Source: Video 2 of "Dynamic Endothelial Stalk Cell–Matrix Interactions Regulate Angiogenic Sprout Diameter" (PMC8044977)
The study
The authors grow human umbilical vein endothelial cells (HUVECs) as a parent vessel lining a 300 µm channel inside a 3D collagen gel on a microfluidic chip. Factors added to a parallel channel induce multicellular sprouts to invade the gel; leading cells are called tip cells and those behind them stalk cells. The authors test how soluble cues, the matrix, the cytoskeleton and proteolysis relate to sprout shape.

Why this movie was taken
It is part of the drug experiments on the cytoskeleton. Sprouts grew for 48 h in 3 mg/ml collagen with 250 nM S1P (a chemoattractant) and 25 ng/ml PMA (which promotes proliferation). Nocodazole (50 ng/ml), which reduces microtubule assembly, was first added when imaging began. Single greyscale panel that looks like transmitted light; no fluorescent marker is shown and no structures are labelled. The printed clock runs from 0 to 760 min over 39 frames, about 20 min apart. Scale bar 50 µm.

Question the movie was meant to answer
What, if anything, happens to the shape and arrangement of cells in a sprout after nocodazole is added, where and when?

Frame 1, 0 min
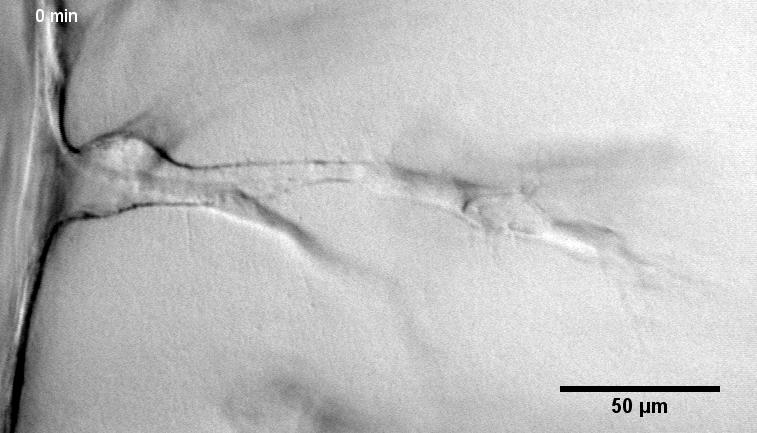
Endothelial cells of the parent vessel have already invaded the collagen as a multicellular sprout, and this frame is the baseline just as nocodazole goes in. The sprout remains joined to the vessel wall through a flared base about 20 µm wide, where a rounded swelling is probably a cell body. Beyond it, stalk cells form a slender, smooth-edged cord, and one branch leaves near the base and tapers into the gel. Farther out the main strand thickens again around what are probably one or two cell bodies, then splits into fine processes roughly 200 µm from the wall, as expected of a leading tip cell. Without a label, I cannot count cells, see junctions or tell whether the stalk has a lumen.

In such sprouts, S1P guides migration, actin protrusions and matrix proteolysis open a path, and stalk cells follow while holding their junctions. Microtubules are known to support long extensions and polarity, and they restrain contractility by sequestering GEF-H1, a RhoA activator. Reducing their assembly therefore tests whether this elongated shape needs them: processes might retract and cells round up or pull together. The thin, extended form here shows a sprout not yet visibly affected.

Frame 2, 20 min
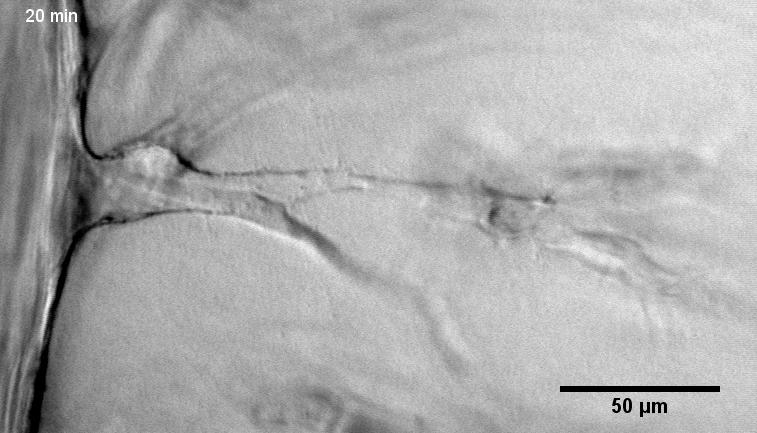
The sprout largely keeps its architecture through the first 20 minutes of nocodazole. Its base is still anchored to the parent vessel with the same flare and rounded swelling, the stalk cells still form a continuous cord, and fine processes still extend from the leading end. The whole scene, vessel wall included, has moved together, so this is not sprout advance. The focal plane has also changed, so the side branch looking longer and clearer does not show growth.

The one possible change lies in the distal main strand, where the thickened region now contains a compact, dark-edged body about 10 µm across and the strand around it looks thinner. That could be early contraction of a cell body, but refocusing could explain it equally well.

At about this dose (50 ng/ml is roughly 170 nM), nocodazole need not strip microtubules away quickly: in cultured U2OS cells, 100 nM sharply slows microtubule growth within about 15 minutes (PMC8657032). Here it must also diffuse through the gel first. Intact adhesions and actin probably also hold the shape for a while.

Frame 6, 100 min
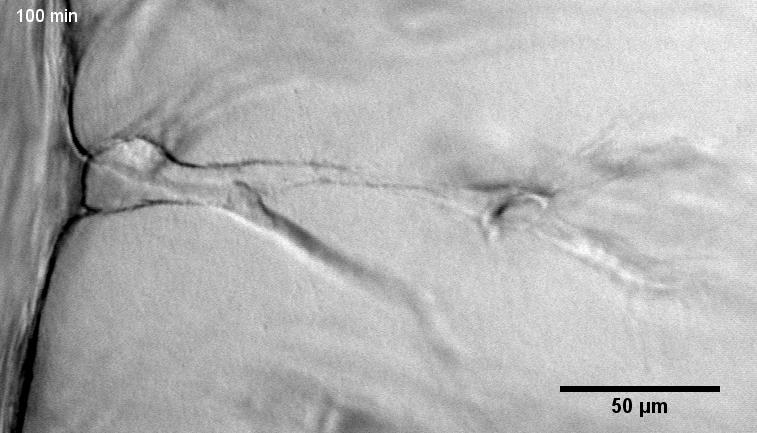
The sprout's junction with the parent vessel is changing, while its overall branched form persists. At 20 min the stalk base opened into the vessel wall without a distinct border. From about 60 min an edge sharpens across this mouth, and by 100 min it is a thin, continuous line about 16 µm long, meeting the wall on both sides. It may be a cell border or the margin of a lining or base cell sliding across the mouth, or refocusing may be revealing an existing border, although the gradual sharpening makes focus alone less likely. In a sprout of the same study imaged without a cytoskeletal drug, internal borders also sharpen, shift and fade, so this need not be a response to nocodazole. No gap is visible, so detachment is not established.

Farther out, the compact body seen at 20 min has not rounded up further; since 40 min it has appeared as a curved edge, which weakens my early-contraction reading. The leading cell's fine processes are rearranging rather than simply withdrawing: short spikes beneath its lower process fade after about 40 min, while slender oblique processes come into view on its upper side by 80-100 min. Focus may contribute to both, but general tip retraction is not seen. The side branch holds its length.

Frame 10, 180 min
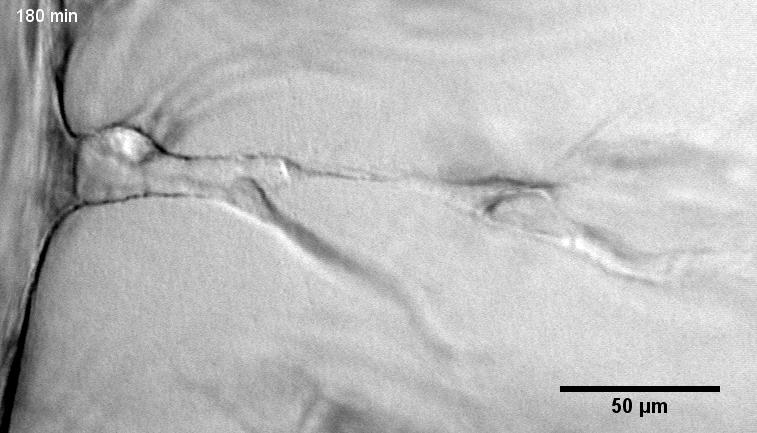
The main change is now in the middle of the stalk, where a stalk cell's leading end is probably drawing back toward the parent vessel. At 120 min the thicker proximal cord still narrowed to a long point, joined to the distal cell by a fine thread. A bright, refractile end appears within that taper by 140 min, then moves about 3 µm back relative to the base and the nearby gel and becomes a blunt step by 180 min. Beyond it, only the thread runs to the distal cell body, so the stalk is thinning locally but is not visibly severed. Loss of microtubule support and GEF-H1-driven contraction would fit; without a label, ordinary cell rearrangement remains possible.

The leading cell, by contrast, still carries long fine processes. An oblique one on its upper side becomes clearer and reaches about 25-30 µm, and a thread about 20-25 µm long now runs out from its lower process. Thin extensions can therefore persist, and may still grow, three hours into the drug.

At the base, the swelling has become brighter and more compact, perhaps as it rounds up. The border across the mouth has faded since 120 min and its pinched lower corner has smoothed, weakening the reading of a free margin there. The side branch keeps its length.

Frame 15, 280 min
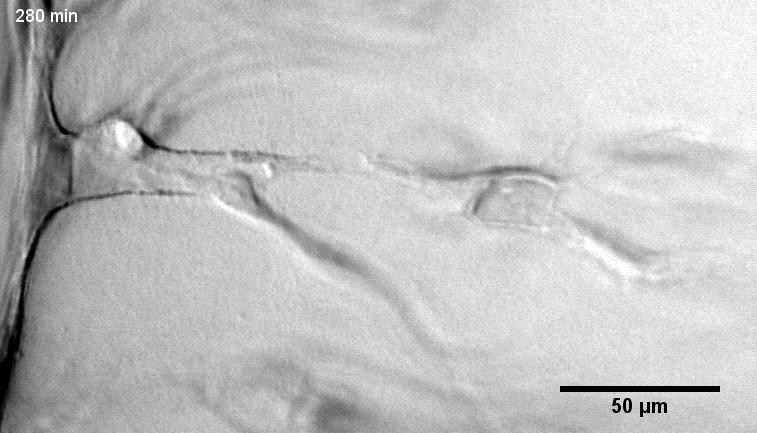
The sprout now seems to be rearranging cell by cell rather than withdrawing as one cord. The thread between the proximal stalk and the distal cell has become faint and interrupted. At 260 min a refractile end appears on its distal side, and by 280 min it faces the proximal strand across a poorly resolved stretch about 10 µm long. The cells may be losing their connection here, though a thread out of focus could still join them. The proximal blunt end draws back about 3 µm by 200-220 min, then recovers, ending less than 2 µm behind its 180 min position. From 220 min a granular wedge also reaches ahead of it, so this cell can probably still protrude.

In the side branch, a dense thickening, probably a cell body or nucleus, travels about 10 µm outward, away from the vessel, while the branch keeps its length. Movement into the sprout has therefore not stopped.

The distal cell body has thickened into a clearly outlined polygon about 25 µm long, and the basal swelling has compacted, both consistent with raised RhoA contractility. The long fine processes beyond the tip are lost between 200 and 240 min, suggesting retraction, although focus also shifts. The boundary across the mouth remains, now straighter and without a gap, so its earlier fading was not disappearance and the base remains attached.

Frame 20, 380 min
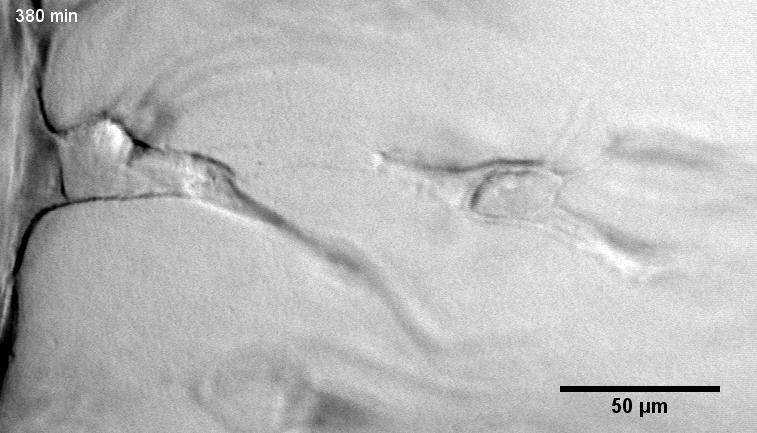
The main strand has probably come apart between the stalk and the distal cell, leaving that cell isolated in the collagen. A thin thread still bridges them at 300 min, so the interruption at 280 min was not yet a clean break. It then becomes beaded and broken, and between 340 and 360 min the proximal tapered process shortens by about 10 µm, far faster than its earlier creep. By 380 min it has merged into a blunt shoulder at the branch point, roughly 45 µm from the distal cell's knob-like inner end. That abrupt withdrawal suggests a tensed process losing its hold once thinned. The faint line still crossing the gap may be a retraction fibre or a collagen track.

The side branch behaves differently. It keeps its length, the cord now runs directly into it, and its dense thickening moves roughly another 7 µm outward, leaving a narrowed neck behind. A cell body is probably still advancing along this branch while the main strand fails.

The distal cell's outline is becoming smoother and more oval, consistent with contraction, though its outer process persists. The basal swelling has broadened rather than compacting further, weakening my rounding interpretation. The base remains attached, with its border intact.

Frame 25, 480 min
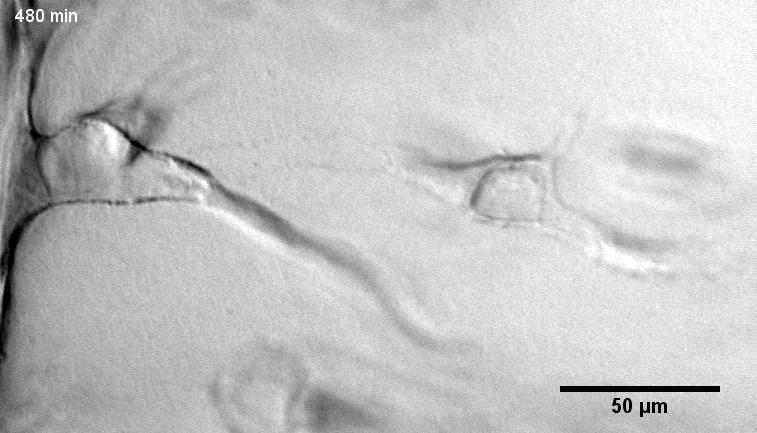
The isolated distal cell continues to contract, while the stalk settles into a simpler, single cord. The distal cell body shortens from about 26 to 21 µm, mostly after 440 min, and a separate curved margin now lies beyond it. The body is probably pulling in while its outer process stays anchored in the collagen, although the margin could belong to a second cell. Neither side regrows across the break, and the faint line there persists, consistent with a retraction fibre or collagen track.

At the branch point, the bulging shoulder flattens by about 440 min as the proximal side branch thickens. The withdrawn stalk material has probably been redistributed into that branch, which has not retracted.

The mouth border shifts about 5 µm toward the vessel with its corners and by 480 min bows that way, suggesting the base cell is pushing or being drawn back. Its bright swelling tightens at 420–440 min, then spreads again, so no lasting rounding is established. The base remains attached.

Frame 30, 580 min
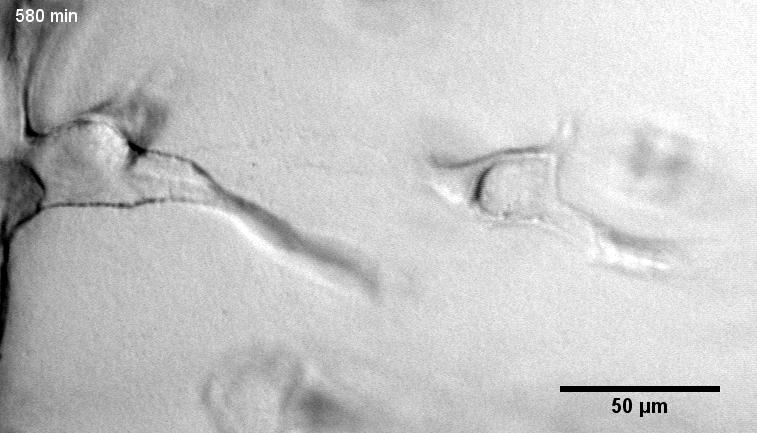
The side branch, the last long extension still joined to the vessel, is now retracting. It holds until about 500 min, then its tip withdraws progressively, drawing back roughly 30 µm by 580 min, although the faint end makes this approximate. The remainder stays tapered with a blunt end. Its earlier persistence was therefore probably delay rather than lasting resistance. Loss of microtubule support with RhoA-driven contraction could explain this, perhaps once tip adhesions weaken; slow detachment in stiff collagen could account for the lag.

At the base, the mouth border reverses its bow: from 520 min a darker, rounded body, probably a vessel-side cell, bulges into the sprout base. This argues against my suggestion that the base cell was pushing back. The bright swelling fades, and the adjoining stalk gains fine ridges and a squarer shoulder, possibly as retracting material folds in.

The distal cell's inner process shortens by about 5–8 µm, but its body contracts no further.

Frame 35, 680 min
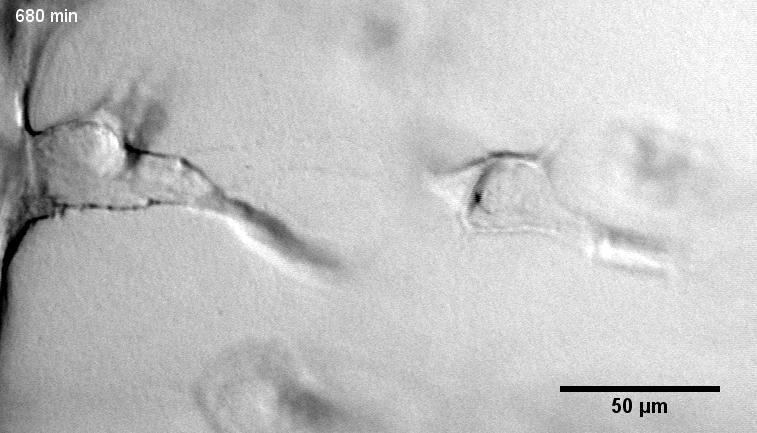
The sprout remnant keeps shortening, though more slowly: the side branch's tip draws back roughly another 10–12 µm, a little over half of it by 620 min, and leaves a blunter, tapered process. Residual tension is probably being spent as its anchorage shrinks toward the base. The stalk behind it is now clearly divided into two lobes by the notch beside the basal swelling, probably two compacted cells still joined to each other.

At the mouth, the vessel-side body recedes by 620 min, leaving an oblique fold that slides along the lower margin and cannot be made out at 680 min. Its broad bulge into the base was therefore transient. The lower margin there becomes rough and granular, perhaps ruffled by contraction, but the base remains attached.

The distal cell develops a distinct circular profile, about 15-16 µm across at 640 min as its outer contour arches; it is already fading by 680 min. This could be a rounded cell body or a nucleus; nocodazole-induced mitotic arrest is possible but untestable without a DNA label. A short lateral process is lost at 640-660 min but is visible again at 680 min, so its loss was brief. The longer outer process persists, so rounding remains incomplete.

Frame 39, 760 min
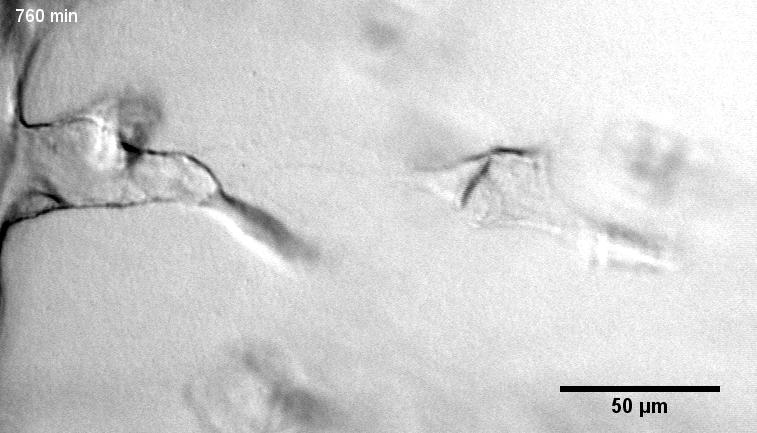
The sprout remnant is still shortening slowly. The side branch loses another 7-8 µm from its tip, and the distal lobe behind it becomes rounder, meeting the remaining process at a sharper shoulder. This fits cell contraction continuing to pull in an extension that no longer has enough microtubule support, although contractility is inferred.

At the lower corner of the mouth, a dark-edged wedge about 12-15 µm long is clear by 700 min and persists, in line with the oblique fold seen before 680 min. A vessel-lining cell is probably re-entering the base, though a folded cell edge would look similar. The granular lower margin smooths, and the base remains attached.

The isolated distal cell briefly shows two rounded contours at 720 min, then becomes angular with a straight inner edge. A long mitotic arrest is therefore unlikely, since rounding was neither complete nor sustained, although the two contours could be a lobed nucleus, which only a DNA label could show. Its short inner process draws out to a finer point by 740-760 min, perhaps a small re-extension, although focus changes too. Its outer process persists, and the break has not been rebuilt: fragmentation and retraction, without full rounding, are the lasting outcome.

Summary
Endothelial cells from the parent vessel formed a branched cord in collagen, normally held out by microtubule-supported extensions, actin contractility, junctions and matrix adhesions. For the first 100 min of nocodazole the overall form persisted, although a border sharpened across the mouth. Long fine processes at the leading cell became clear between about 80 and 200 min and were lost by 240 min. From 120–180 min the main strand thinned in mid-stalk as a proximal cell end drew back about 3 µm. The remaining thread became interrupted by 280 min, and between 340 and 360 min the proximal process withdrew abruptly by about 10 µm. The distal cell was then isolated and contracted moderately, keeping its outer process. Meanwhile a thickening in the side branch, probably a cell body, moved roughly 15–20 µm outward between about 180 and 380 min. That branch held its length until about 500 min, then lost roughly 45–50 µm by 760 min, fastest before 580 min. The cells near the base became compact and lobed but stayed attached to the vessel. Raised RhoA contractility acting on poorly supported extensions fits this sequence, but neither microtubules nor contractility were seen.

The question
The movie answers this partly. It shows clearly what changed: the long, continuous sprout broke in mid-stalk, its extensions retracted, and a short base-attached remnant was left apart from a distal cell. Comparing 0 and 100 min shows early persistence; 120–180 min, thinning; 280–380 min, separation; 500–760 min, branch retraction. Cells became shorter and blunter without fully rounding, and no lost connection reformed. The cause is less certain, because this is one sprout with no matched vehicle control, pre-drug sequence, microtubule label or washout. Other sprouts of the study help a little: one imaged without a cytoskeletal drug, at a higher PMA dose, stayed continuous and did not shorten over 480 min, although its internal borders also shifted; one given podophyllotoxin, another microtubule inhibitor, held its form for about 400 min, then rounded up and fragmented. A delayed collapse thus fits microtubule loss, whereas the border changes at the mouth need not be drug effects. Contractility may not be the whole mechanism: in endothelial cells lacking the microtubule-stabilising protein CAMSAP2, blocking ROCK or myosin did not rescue sprouting (PMC5898915). Focus changes and drift blur fine tips, and cell number and junctions cannot be resolved, so the break being cell–cell rather than within a cell remains inferred.

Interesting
First, the main strand failed some 150 min before the side branch began retracting, and a cell body was apparently still moving out along that branch as the main strand broke. Tip adhesion, tension or drug exposure may differ between them. The delay and the outward movement are clear, the cause uncertain. Tubulin, paxillin, F-actin and nuclear reporters, with and without ROCK inhibition, across many sprouts, would test this.

Second, mainly between 420 and 540 min the vessel wall recedes by roughly 5 µm relative to the notch beside the basal swelling, and by about 3–4 µm relative to specks in the nearby gel, lengthening the base, while the mouth border changes its curvature. The lining may be contracting, or pressure or gel deformation may be acting. I am moderately sure of the displacement, not of its source. Tracking beads in the gel, controlling channel pressure and labelling VE-cadherin would separate these.

Third, a faint line still spans the break at 760 min. It could be a retraction fibre or an aligned collagen track that could guide regrowth. I am fairly sure it persists, unsure what it is. Membrane labelling with collagen reflection imaging, then nocodazole washout, would show its identity and whether cells reuse it.

